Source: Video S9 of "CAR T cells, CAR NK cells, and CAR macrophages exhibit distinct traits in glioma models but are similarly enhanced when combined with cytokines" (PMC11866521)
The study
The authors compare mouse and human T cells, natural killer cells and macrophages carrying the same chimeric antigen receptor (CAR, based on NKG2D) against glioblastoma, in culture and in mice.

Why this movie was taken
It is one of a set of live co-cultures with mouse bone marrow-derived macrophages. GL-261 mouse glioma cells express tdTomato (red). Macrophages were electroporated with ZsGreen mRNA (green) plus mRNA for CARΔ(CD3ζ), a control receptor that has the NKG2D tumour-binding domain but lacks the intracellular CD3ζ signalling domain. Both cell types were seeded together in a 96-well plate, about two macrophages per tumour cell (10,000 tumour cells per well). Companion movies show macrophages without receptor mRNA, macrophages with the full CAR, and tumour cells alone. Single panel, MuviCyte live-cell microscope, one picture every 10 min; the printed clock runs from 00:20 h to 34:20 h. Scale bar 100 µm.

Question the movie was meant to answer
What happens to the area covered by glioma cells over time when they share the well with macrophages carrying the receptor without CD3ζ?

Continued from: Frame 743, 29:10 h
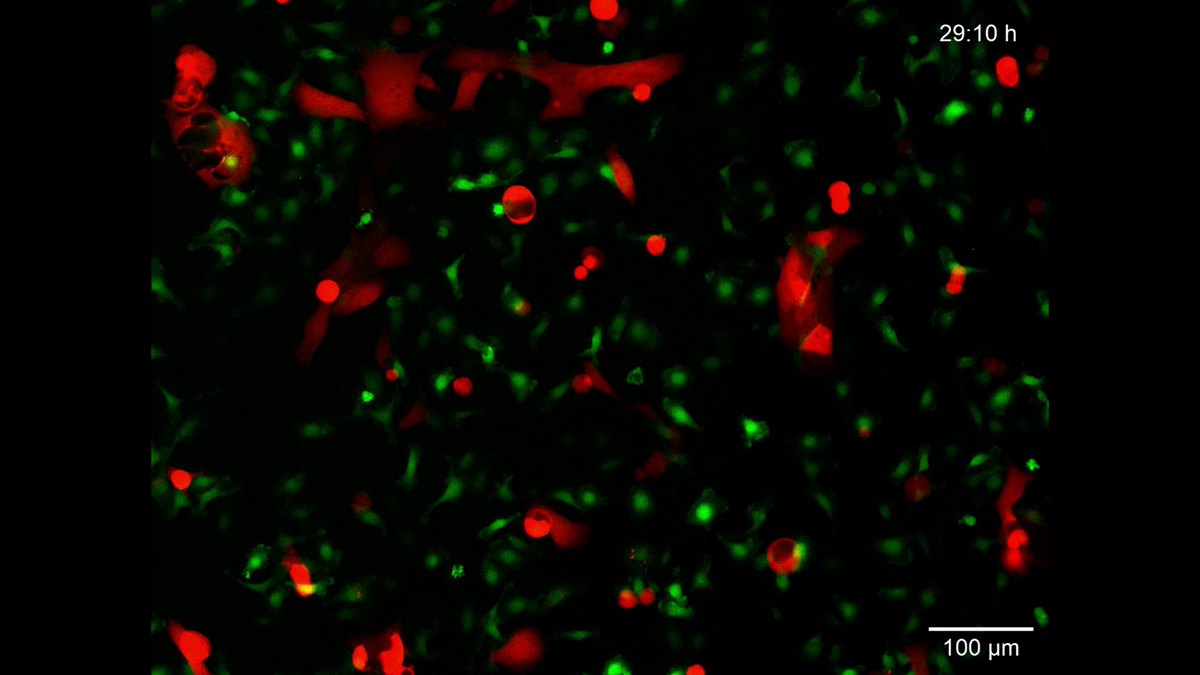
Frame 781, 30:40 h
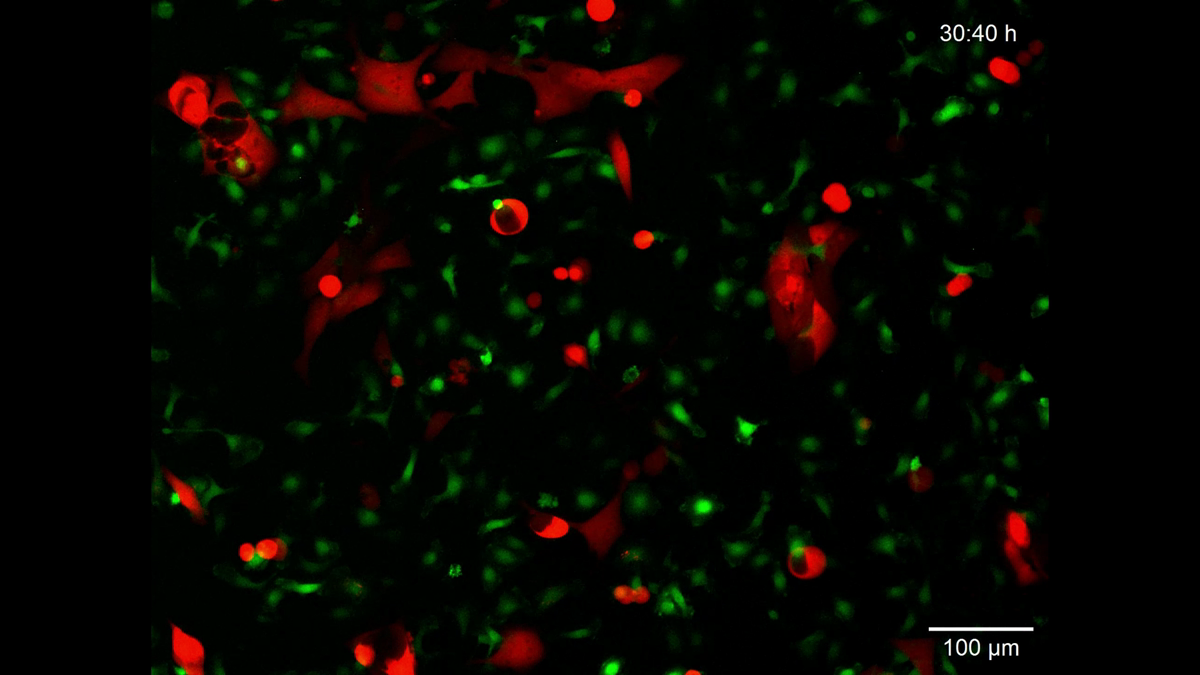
The glioma cells keep exchanging spread and contracted states, so tumour coverage is nearly balanced. At lower centre, the flat cell beside the cavitated one widens into a triangle by 30:10 h and sends a thin arm to a dim round neighbour, probably by actin protrusion. Its round partner opens into a crescent yet stays bright. The left-edge cell goes from round to triangular to spindle-shaped. Near the centre, however, a spindle and its round neighbour become one compact body between 30:20 and 30:40 h, fitting sudden contraction or stacking.

At lower left, the ZsGreen-contacted glioma cell comes free of that overlap and rounds by 29:30 h, then separates into round bodies from 29:50 h as ZsGreen overlaps it again. Division, blebbing and fragmentation all remain possible, and the bodies stay bright. The paired spheres at right draw back together, weakening division there.

Left of centre, a former uptake candidate now sits clear of ZsGreen, confirming loose attachment. Nearby, a dim glioma body becomes a cluster of lobes, possible early death. The upper-centre cell survives as its macrophage, now a tight sphere, shifts onto its rim.

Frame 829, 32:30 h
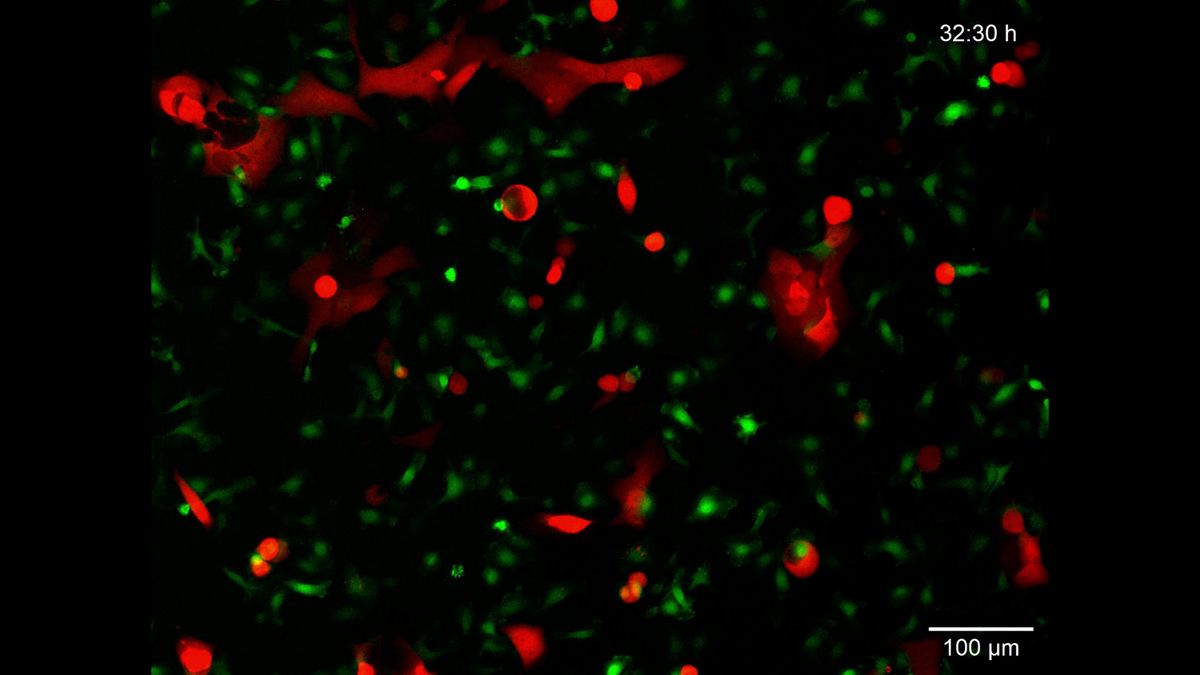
The glioma cells keep rounding and respreading, so tumour coverage stays nearly balanced. The spindle below the top sheet shortens by 31:30 h, is a sphere at 31:50 h and is tapered again by 32:30 h, with no daughters. That fits brief adhesion loss and actomyosin contraction rather than completed division. At lower centre, the crescent-shaped cell fills out into a smooth spindle while its triangular neighbour narrows and comes to overlap ZsGreen.

Left of centre, the lobed dim glioma body smooths into a sphere by 31:30 h and stays intact, so my suggestion of early death there was probably wrong; reversible blebbing fits better.

Macrophage contacts tighten without clear uptake. ZsGreen comes to lie against the paired bodies at lower left and over part of a reshaping glioma cell near the centre, yet tdTomato persists in both. The upper-centre macrophage slides around its partner's rim, and that cell survives. Another macrophage left of centre contracts abruptly into a bright body by 32:10 h, through detachment or possibly early death.

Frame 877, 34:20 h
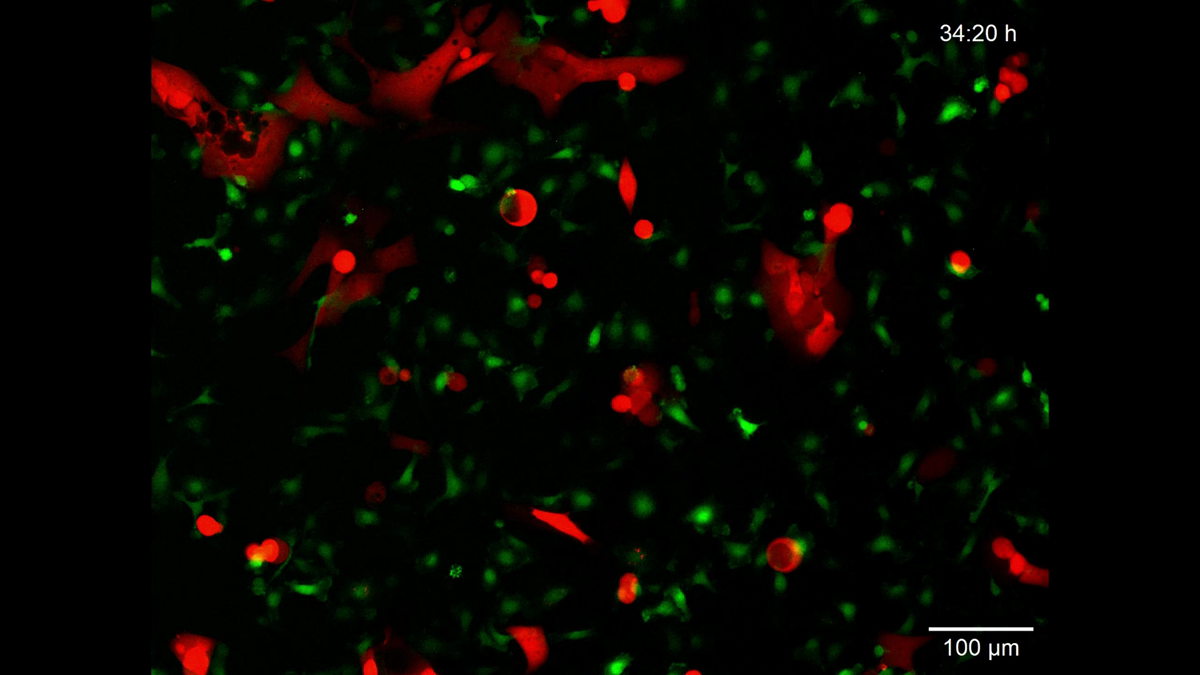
The glioma cells end the recording still motile, spreading and largely intact. The lower-centre triangular cell lengthens upward, then frees its lower end after 33:20 h. By 34:20 h it has moved roughly 100 µm to join a rounded cluster, probably by forward protrusion and rear adhesion release, leaving the ZsGreen that overlapped it behind. At upper left, rounded bodies flatten into the cavitated sheet, while at lower left a spindle rounds by 34:20 h, so coverage gains are partly offset.

At right, a macrophage shortens against a round glioma cell and caps it by 32:50 h, yet tdTomato persists. At lower right, ZsGreen shifts from the cavity to the rim of another survivor. The macrophage left of centre that contracted earlier now fades and disappears, favouring death over simple detachment. The lower-centre macrophage still carries tdTomato specks, with only about an eighth of the signal its cargo had at 05:40 h, consistent with nearly complete digestion.

Tumour coverage therefore finishes at about 2.7 times its start, even though macrophages engulfed several glioma bodies in the first hours. Phagocytosis without CD3ζ was real but too rare to offset spreading, which is what one would expect if the native receptors set the pace.

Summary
NKG2D on CARΔ can bind glioma stress ligands, but without CD3ζ it lacks the ITAMs that, in other CAR macrophages, trigger engulfment, probably through Syk [PMC6008046]. Macrophages keep their native phagocytic receptors, and here they used them. They attached first, elongating by 01:10 h, and rimmed glioma cells from about 00:40 h. At lower left, one formed a cup on a spread glioma cell at 05:10–05:30 h, swallowed it and carried the shrinking core away. At lower centre, another reduced its tdTomato cargo to specks by 15:00 h. One contacted cell left of centre burst at 04:40 h. These losses were few. Most contacts were long but loose, and most glioma cells survived. The majority stayed round until about 08:00 h; a minority then spread, with the top cluster flat by 11:40 h, the big upper-left cell by 17:40 h and others from 21:10 h. Rounding, blebbing, cavities and splitting often reversed, probably through changing adhesion and actomyosin tension. A few macrophages shrank or broke up, probably dying.

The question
The area covered by glioma cells increased about 2.7-fold, from 2.4% to 6.5% of the field. It was flat for the first six hours, 1.2 times its start at 11:40 h, 1.6 at 19:40 h, 2.2 at 27:10 h, then paused between 29:10 and 32:30 h before a final rise. Different brightness limits gave 2.5- to 2.7-fold. Separate tdTomato bodies did not multiply, so flattening explains much of the gain, with an unknown share from division and cells entering. Measured the same way, the companion movies rose about 2.8-fold with macrophages lacking receptor mRNA, 2.1-fold with the full CAR and 2.9-fold with tumour cells alone. CARΔ macrophages therefore did little to slow coverage here, but each condition is a single field, so only replicates can establish the small differences.

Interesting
1. Macrophages engulfed whole small glioma cells without CD3ζ. Native receptors for exposed lipids or stress signals are likely; if CARΔ keeps NKG2D's transmembrane part, pairing with endogenous DAP10 or DAP12 is also possible. I am confident of uptake at lower left and lower centre, not of the receptor. Mock macrophages, NKG2D blockade, cytochalasin D and a pH-sensitive tumour label would test it.

2. Glioma cells opened and closed large cavities and survived: the ring cell right of the top cell collapsed within ten minutes at 18:40–18:50 h without losing tdTomato, then reopened by 22:30 h. Large cavities also appear in the tumour-alone companion, so macrophages are not required. Swollen macropinosomes or stress vacuoles are possible; dextran uptake, membrane dye and confocal stacks would distinguish them from surface indentations.

3. Rounded glioma cells split in two and then rejoined: at the bottom edge the pair seen at 25:50 h was one sphere by 27:10 h, and the right-hand pair formed at 20:50 h was one rounded body by about 32:10 h. Failed cytokinesis leaving binucleate cells could explain both, as could blebbing or stacking. My confidence in the sequence is high, in the cause low. A nuclear label and longer tracking would settle it.

